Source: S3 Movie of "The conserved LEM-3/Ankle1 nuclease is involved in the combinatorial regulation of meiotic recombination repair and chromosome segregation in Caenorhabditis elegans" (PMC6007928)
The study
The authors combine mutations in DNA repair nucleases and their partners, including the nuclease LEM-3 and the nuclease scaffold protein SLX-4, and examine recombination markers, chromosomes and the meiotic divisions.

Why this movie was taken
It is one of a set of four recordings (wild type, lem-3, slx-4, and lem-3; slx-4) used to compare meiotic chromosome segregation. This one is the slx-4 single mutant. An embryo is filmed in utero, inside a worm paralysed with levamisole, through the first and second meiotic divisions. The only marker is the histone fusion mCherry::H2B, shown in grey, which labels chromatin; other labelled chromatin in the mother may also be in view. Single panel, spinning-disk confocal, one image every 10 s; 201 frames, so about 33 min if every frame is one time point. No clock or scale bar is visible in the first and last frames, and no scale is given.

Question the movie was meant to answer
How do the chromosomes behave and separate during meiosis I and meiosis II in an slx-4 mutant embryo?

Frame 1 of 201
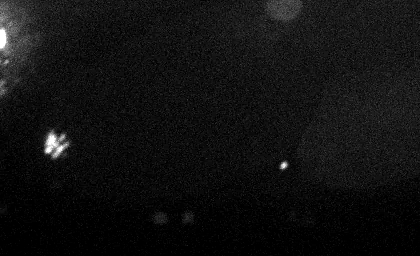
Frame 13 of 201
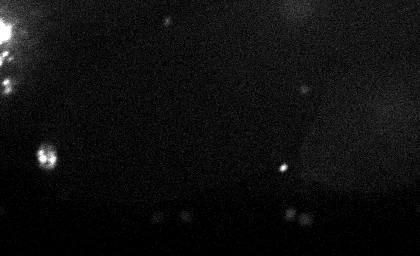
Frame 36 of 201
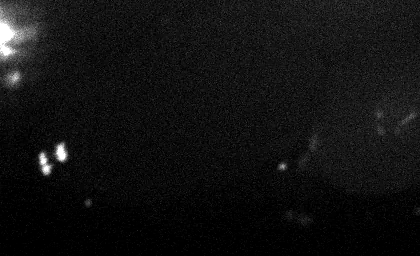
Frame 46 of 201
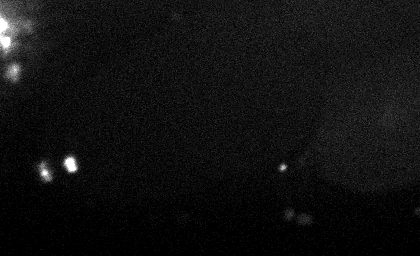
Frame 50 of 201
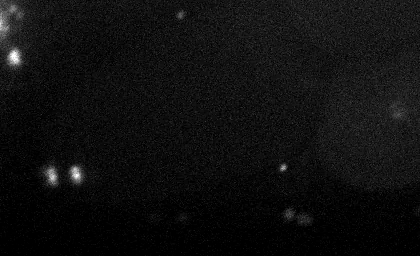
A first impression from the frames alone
A single edge strand joins the homolog sets, lets go beside the inner set and stays on the outer set. Seen: the plates part while one strand at a single edge spans the gap (clear in frame 23). By frame 29 it is a foot on the outer, polar-body-bound set, and by frame 35 the foot is gone and the outer set becomes two-lobed. Established: SLX-4 supports nucleases that resolve recombination intermediates, and bridges or lagging chromosomes have been reported at this transition after its loss. Inference: one homolog pair may have stayed joined and then been cut or snapped close to the retained set. The break is at one end, not in the middle, which gives a hint about where release occurs. A long chromosome arm that lags, or a tilted bivalent, would look similar.

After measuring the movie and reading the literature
Bridge in anaphase I parts off-centre, leaving stub
In one slx-4 mutant worm egg, a strand of chromatin at a single edge joins the two separating chromosome sets, and when it parts most of it stays as a stub on the set bound for the polar body; the paper already shows and arrows this linkage, and only the off-centre parting is extra.

Two tests that would decide the mechanism cannot be run here: there is no spo-11; slx-4 recording and no z-stack. What follows is one slx-4 egg.

When homologs part in the first meiotic division, nothing should hold the sets together. In this egg something does. As the plates open, one strand of labelled chromatin crosses the gap at a single edge in about frames 22-28. It is far brighter than the darkest part of the same gap, so blur between saturated plates cannot be the whole explanation. When the strand first drops out, a stub on the outer, polar-body-bound set fills about 70-80% of the gap. The stub stays nearly in place while the inner set moves off, then merges into a tilting, two-lobed outer set by frames 34-36. The first reader's description is correct.

The controls fit a real linkage, within limits. At an opening of 0.8 plate lengths the wild-type gap holds 16 grey levels above background, against 169 here; at 1.0, 12 against 75-98. Wild type does show gap signal earlier, about 100 at 0.54-0.57, and lem-3 shows a diffuse 29-50 with no strand but one set out of focus. lem-3; slx-4 shows a longer-lived edge strand. So the linkage appears in 1 of 3 other movies, in the genotype where it is expected.

The interpretation is partly supported. The authors scored meiosis I linkages in 9 of 14 slx-4 embryos and none in wild type or lem-3, and slx-4 homologs are already linked abnormally before the division. That the strand was cut or snapped near the retained set is not shown, and several measurements go against it. The signal fades over about a minute. No recoil is seen at 10 s intervals. The thinnest point starts central, or slightly toward the outer set, before moving inward. In the double mutant it is near the middle. A trailing arm, or a linkage lying off-centre along an arm, would leave the same stub. A thread too thin to see may also remain, since the sets approach again at frames 54-60, though wild-type sets do too.

The paper already presents this event: Fig 7F, slx-4 anaphase I, matches about frames 28-31 by eye, with its arrowhead at the gap beyond the foot. Bridges in related mutants were filmed in 2013, and bridges resolving within anaphase I in oocytes with excess crossovers. What is left is where one strand parted, in one egg: a detail of a published example.

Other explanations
1. A late-separating arm that simply lags and lets go with no unresolved DNA joint (about 20%). For: thick strand, no recoil, gradual fading, smooth merging. Against: no strand in the wild-type movie, none scored in wild type (Fig 7G). The spo-11; slx-4 test cannot be run here. 
2. Tilted bivalent or overlap in projection (about 5%). For: single plane, clear tilt from frame 33, two-lobed outer set by 36; it may explain why the stub disappears. Against: the strand is continuous across an opening gap for 6-7 frames before the tilt. 
3. A thread too thin for H2B persists after frame 33 (compatible with the main reading, about 30%). For: sets come close again at frames 54-60 and a chromosome-like spot lies between polar body and meiosis II plate to about frame 75. Against: no thread at frames 34-46, and wild-type sets also re-approach. 
4. Blur or saturation alone: excluded as the whole cause, since the same gap falls to 9-28 above background at its lowest point in frames 29-31 while the strand is 57-98. It may still shift the apparent end by a pixel or so.

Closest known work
Nearest: PMC6007928 (source, opened): same embryo, same linkage arrowed and counted. Left as new: only that the strand parts off-centre in this one embryo. 
PMC7508374 (opened, passages): live meT7 oocytes with excess crossovers, anaphase I bridges 8/14, 3/8 resolved within anaphase I; 4/8 tethers extruded with the second polar body. Differs: genotype; no end of parting in the passages read. 
PMC3715425 (opened, passages): live H2B::GFP, bridges in mus-81; xpf-1, slx-1; xpf-1 and mus-81; him-6 in meiosis I, later resolved; slx-4 linked pairs at diakinesis. Differs: no position of parting in the passages read. 
PMC13108560 (opened, passages): slx-4 deletion allele with anaphase I bridges and lagging chromosomes in oocytes, not live. 
PMC4412107 (opened, passages): lagging univalents go preferentially to the first polar body; whole chromosomes, not bridges. 
PMC5820297 (search abstract only): LEM-3 processes mitotic bridges at the midbody.

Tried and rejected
Repeated or spliced frames: none in all 201. Blur or saturation as sole cause: rejected. Recoil as evidence for a cut: none seen at 10 s. Counting meiosis II chromosomes to see whether one was gained or lost: spots overlap, not countable. The lem-3 clustering failed in frames 46-51 of a check and was rerun with a lower threshold: diffuse gap signal, no strand, one set defocused, frame 51 still failed. Literature: checks gave no report, in the titles and openings shown, on which end such bridges part; the search covers only open papers.

